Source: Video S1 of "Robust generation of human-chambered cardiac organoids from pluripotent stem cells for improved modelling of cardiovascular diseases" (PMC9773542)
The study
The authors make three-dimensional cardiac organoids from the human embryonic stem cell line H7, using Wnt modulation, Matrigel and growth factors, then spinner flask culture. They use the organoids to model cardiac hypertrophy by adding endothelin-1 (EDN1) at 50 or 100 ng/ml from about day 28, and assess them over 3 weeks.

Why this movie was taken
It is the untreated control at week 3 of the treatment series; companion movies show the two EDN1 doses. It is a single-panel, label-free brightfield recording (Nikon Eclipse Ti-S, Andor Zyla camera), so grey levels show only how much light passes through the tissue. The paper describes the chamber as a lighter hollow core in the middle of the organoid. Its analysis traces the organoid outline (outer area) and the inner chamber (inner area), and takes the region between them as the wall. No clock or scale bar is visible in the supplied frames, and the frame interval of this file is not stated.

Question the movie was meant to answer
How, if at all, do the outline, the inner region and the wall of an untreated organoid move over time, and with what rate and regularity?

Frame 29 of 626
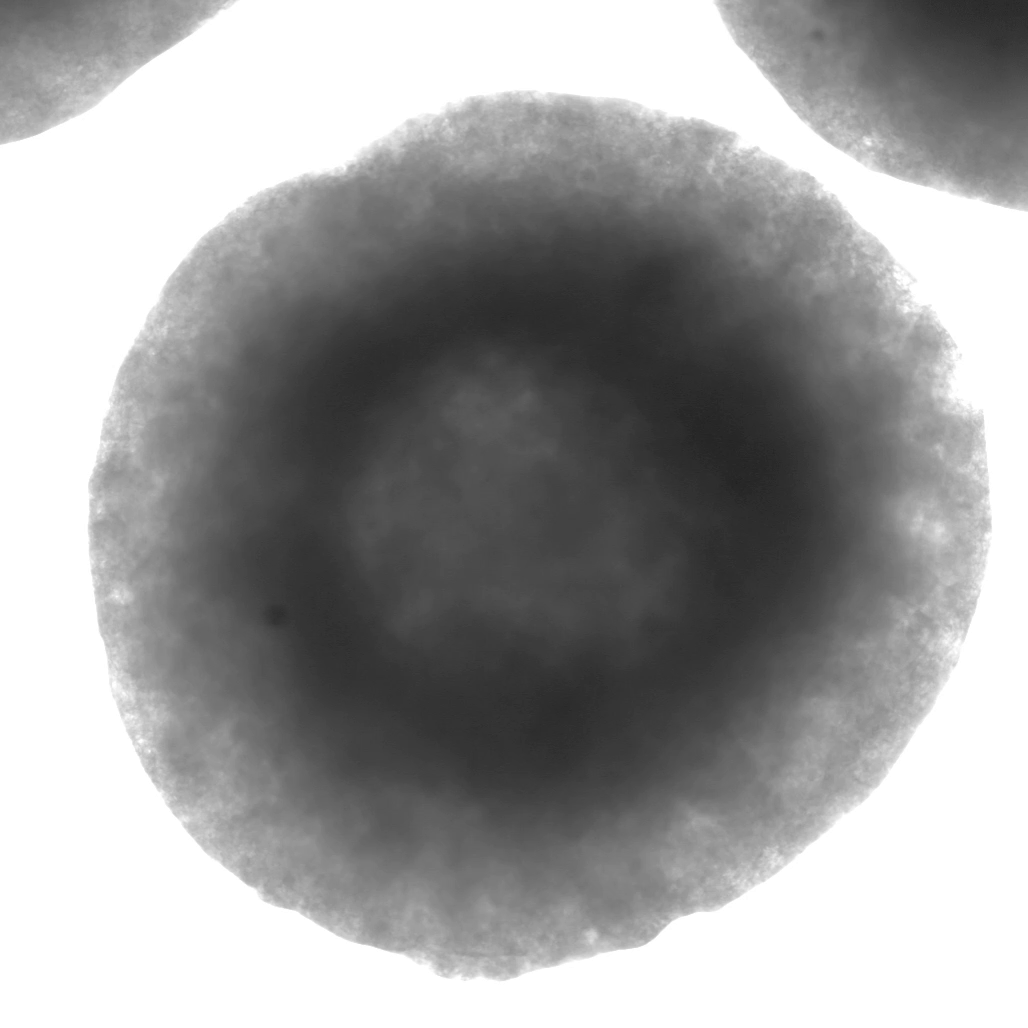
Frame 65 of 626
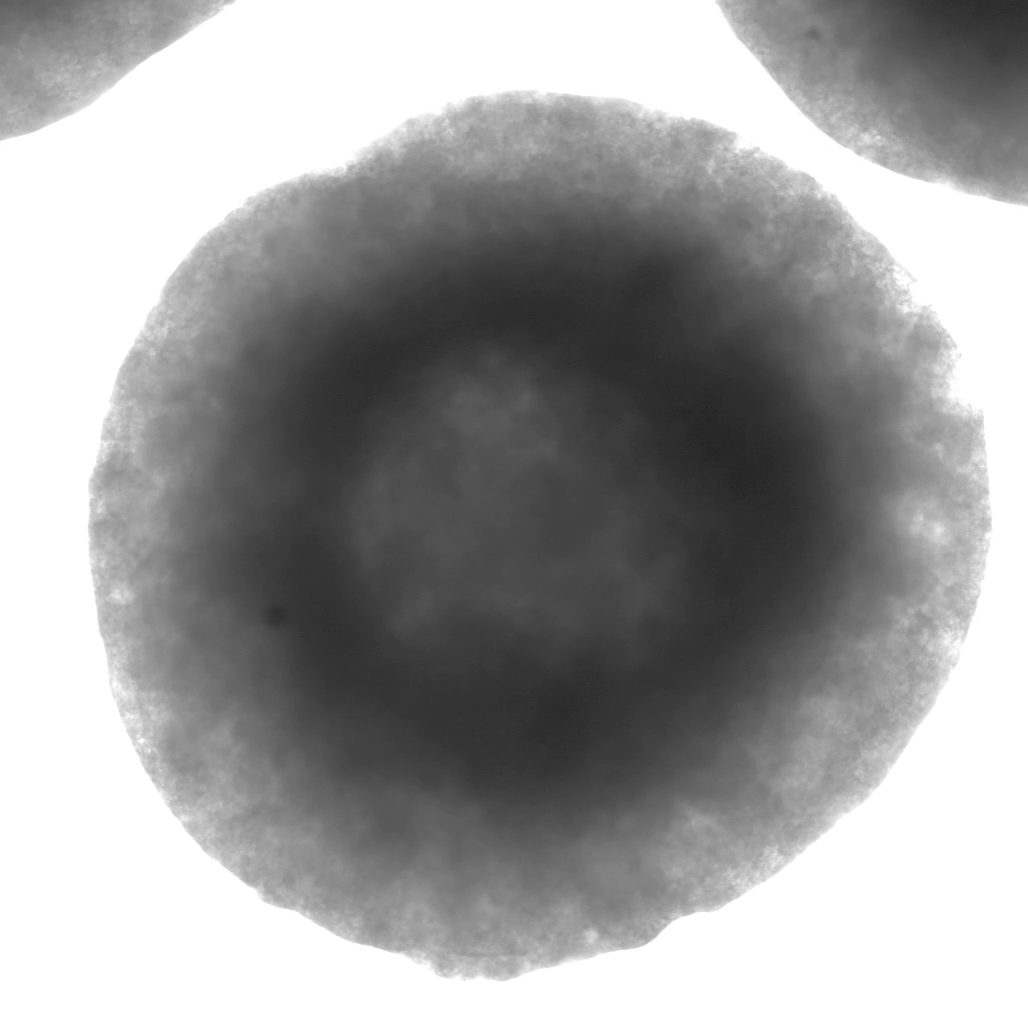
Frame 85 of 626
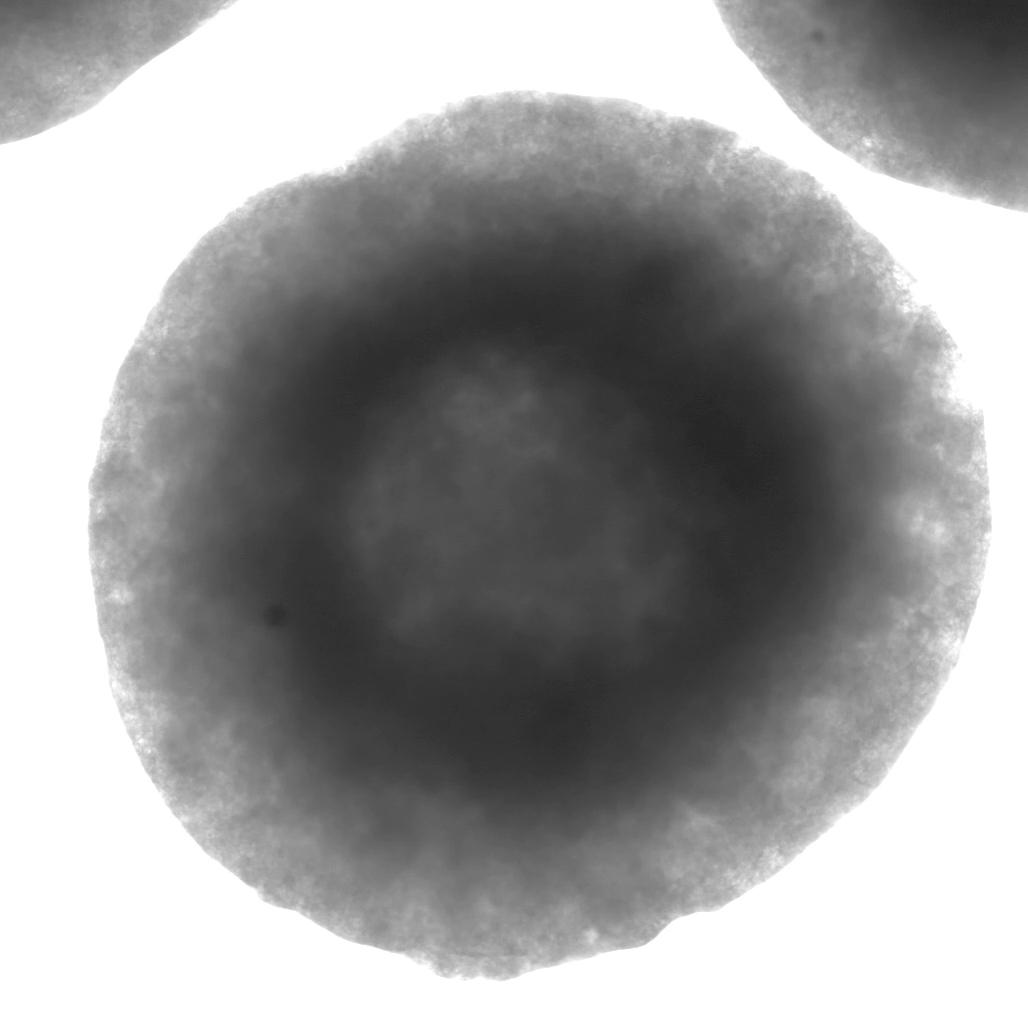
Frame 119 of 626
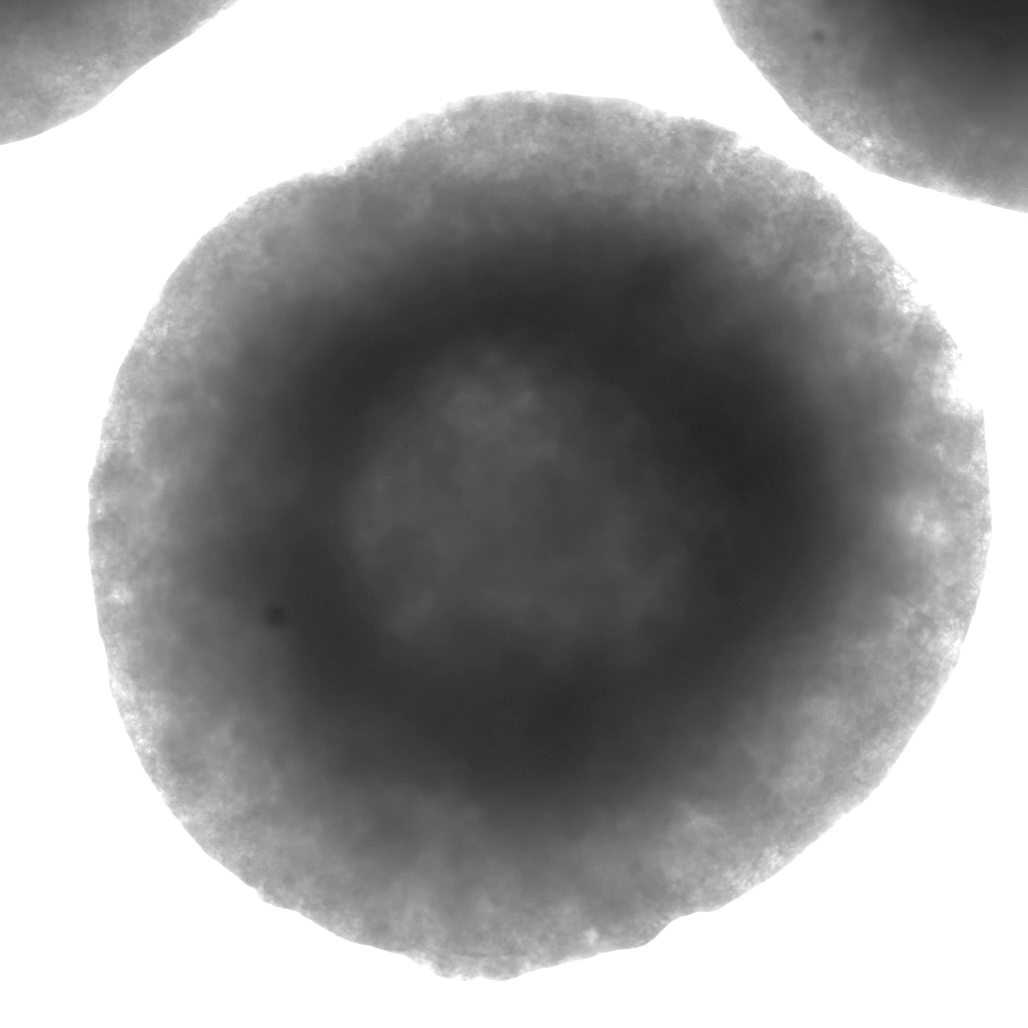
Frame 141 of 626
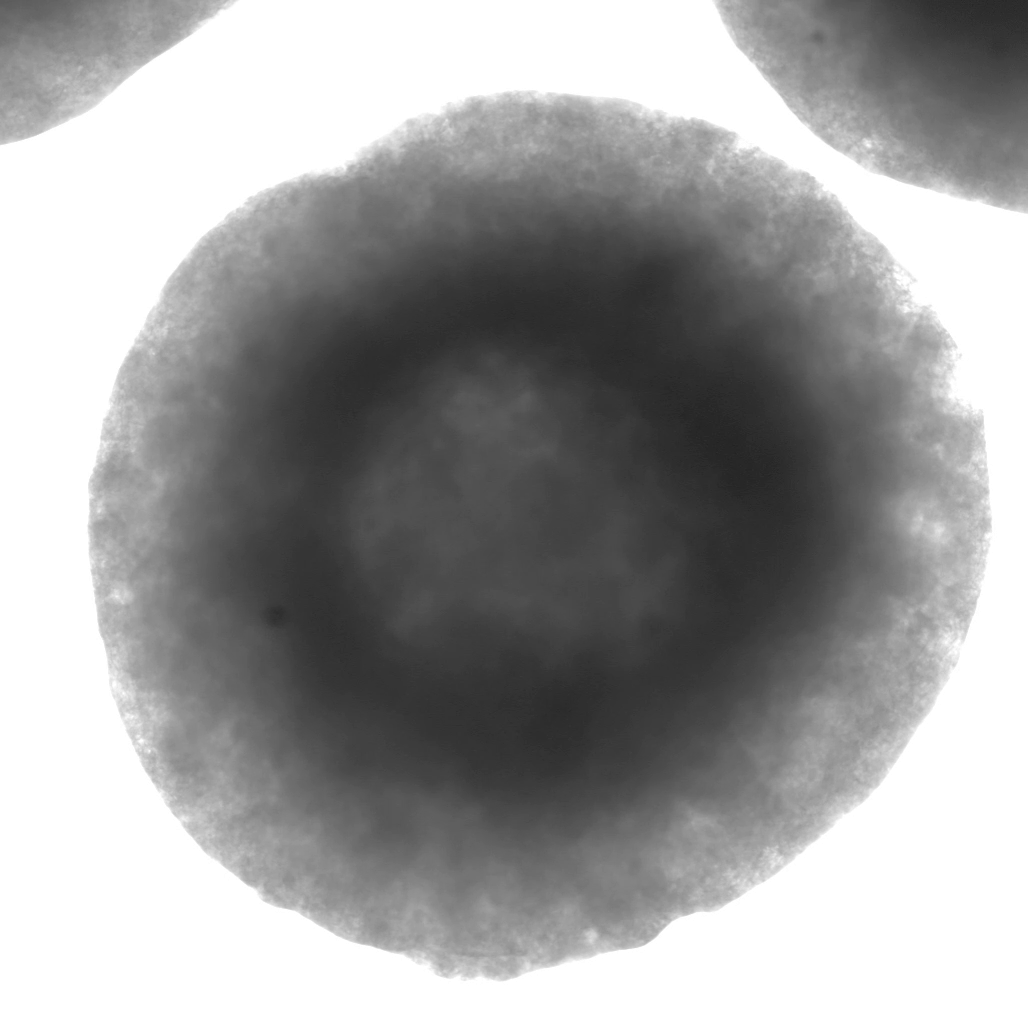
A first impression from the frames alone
The nearer neighbour keeps near-strict time, with one late beat and no lasting clock reset. Recorded peaks are 9, 65, 125, 183, 239, 303, 353, 411, 471, 525 and 585. A strict clock of 57.6 frames drawn through the first and last peaks fits every beat within about 2.5 frames, except 303, which is about 6 late. The next beat (353) is back on the original grid. If each cycle's timing noise reset the clock, a late beat would delay all later beats. Instead the timing error does not accumulate, and successive intervals are negatively correlated (about -0.6, from only 10 intervals). Inference: a steady hidden pacemaker whose impulse once took longer to engage the muscle seen at this margin. This is stronger than the earlier point about long-short pairs, because the whole sequence fits one grid. Timing is good only to about 2 frames, which by itself adds some negative correlation, but hardly a 6-frame delay followed by full recovery. The central organoid wanders more around its own grid, so this may not apply to it.

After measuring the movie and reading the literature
One late beat, then back on time
In a neighbouring untreated heart organoid, one of eleven beats came about five frames late and the next was back on the old rhythm, but eleven beats are too few to tell a hidden steady pacemaker from ordinary beat-to-beat variation.

The deciding tests, voltage mapping of the pacemaker region and recordings of hundreds of beats, cannot be made from this movie, so the proposed cause stays untested.

The field holds three separately beating organoids. The upper-right neighbour contracts eleven times, at the times first listed. One beat of the eleven, at frame 303, is about 5 frames late. This is not an effect of two-frame sampling: the lateness is the same at quarter, half and three-quarter contraction and when measured from interior texture. The next beat is back within 0.7 frame of a grid fitted without the late one, and the other ten scatter by 1.1 frames. The observation stands, with the correlation reduced from -0.6 to about -0.5.

The inference is not established. If every interval is drawn afresh, such a run still occurs in about 5-8% of shuffles or simulations, and the longest interval is directly followed by the shortest in 10%. One organoid this extreme among three is expected 15-22% of the time. The other two in the field do not reject chance singly, and 0 of 8 organoids in the five companion movies are grid-like, though those are treated or calcium recordings. Evidence pointing the other way: raw minima give p of 0.02-0.04, and pooling the three main organoids gives p=0.044 on accumulated error but 0.19 on correlation. The test is also weak: a true clock would be detected one time in three.

Even if timing error truly does not accumulate, a delayed exit is only one reading. A pacemaker in which a long cycle is followed by a short one predicts the same correlation. The late contraction had a normal upstroke, width and amplitude; two of the visible blocks moved about 0.3 frame later than usual, below the sampling step. If the file spans about 30 s, an inference from the paper's sampling, the delay is about a quarter of a second, long for so small a tissue. The central organoid's beat came after the late onset, so did not cause it.

The paper reports mean interval and SD, and plots area for single organoids (Fig. 5, Fig. 6, Fig. S6), not interval order. Interval variability in stem-cell cardiac clusters is well described, generally in a persistent rather than clock-corrected form (my inference). I commit to ordinary variability at about 55%, pacemaker memory 22%, delayed exit 13%.

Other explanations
1) Memory within the pacemaker, long cycle then short cycle, about 22%. For: last four intervals alternate 56.4, 60.4, 55.5, 59.7. Against: very few cycles, same borderline p. It predicts the same negative lag-1 correlation as rival 2 and the movie cannot separate them. 
2) Steady hidden pacemaker with one delayed exit (first reader), about 13%. For: return to grid, scatter 1.07 otherwise. Against: borderline statistics; normal waveform. Most visible blocks of the neighbour reach half-motion at their usual time after the edge; two blocks near (0,880) and (0,930) are about 0.3 frame later than in other beats. That is below the two-frame sampling, but is the one regional sign that would fit an altered spread. Any 5-frame delay would lie out of view. If the file spans about 30 s (inference from the roughly 300 images at 0.1 s), it is about 0.24 s, long for conduction in so small a tissue. 
3) Premature beat at 353 or a moved pacemaker site, about 6%. Against: amplitude 1677 on trend, normal waveform. 
4) Pull from the central organoid, about 3%. Its beat (304.1) follows the late onset (298.8), and neighbour intervals show no consistent dependence on its phase. It precedes the short interval that follows, so a one-off shortening is not excluded. 
5) Time-base or sampling fault, about 1%. In Video S5 both organoids have their shortest interval at the same beat (14.6 and 12.5), what a frame loss would look like (inference); the main movie shows no such shared pair.

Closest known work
Nearest: PMC6773847 (opened in passages), interval variability with Poincare plots in 21 hESC and 19 hiPSC beating clusters. Same: spontaneous beat-to-beat variability in hESC cardiac clusters (mean CV 0.020 for hESC). Differs: electrode recordings over minutes; SDSD (6 ms) below SDNN (17 ms), implying positive serial correlation (my inference), opposite to this organoid. Left as new: only one late beat with recovery in one organoid, cause unknown. 
Others opened in passages: PMC9541716, murine cultures with persistent, fractal intervals (example alpha 0.76). PMC8178324, interval CV in filmed hES cardiomyocyte clusters; no resetting analysis in the passages returned. PMC8920264, pacemaker translocations in stem cell-derived monolayers, lag map up to 35 ms in one recording. PMC11099791, sinoatrial exit block inferred from interval patterns and a model in dogs: same logic of hidden pacemaker with blocked or delayed exit, but whole diseased hearts. Not opened, seen in search only: PMC7928380, PMC5968354, PMC6864514.

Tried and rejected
Central organoid causing the delay (its beat comes after). Dropped or duplicated frames (every second frame only). Threshold or outline-drift effect (same lateness at all levels and from interior texture). Abnormal waveform. Regional delay at the late beat: only about 0.3 frame in two blocks, not interpretable; block (150,730) gave scattered times and was left out as probably gap or central-organoid tissue. Lag-2 correlation (-0.19 neighbour) did not help to separate models. Video S6 left organoid, first left out, was scored after detrending: ratio p=0.955, correlation p=0.11, but with about 4.6 frames per beat it is poorly sampled.

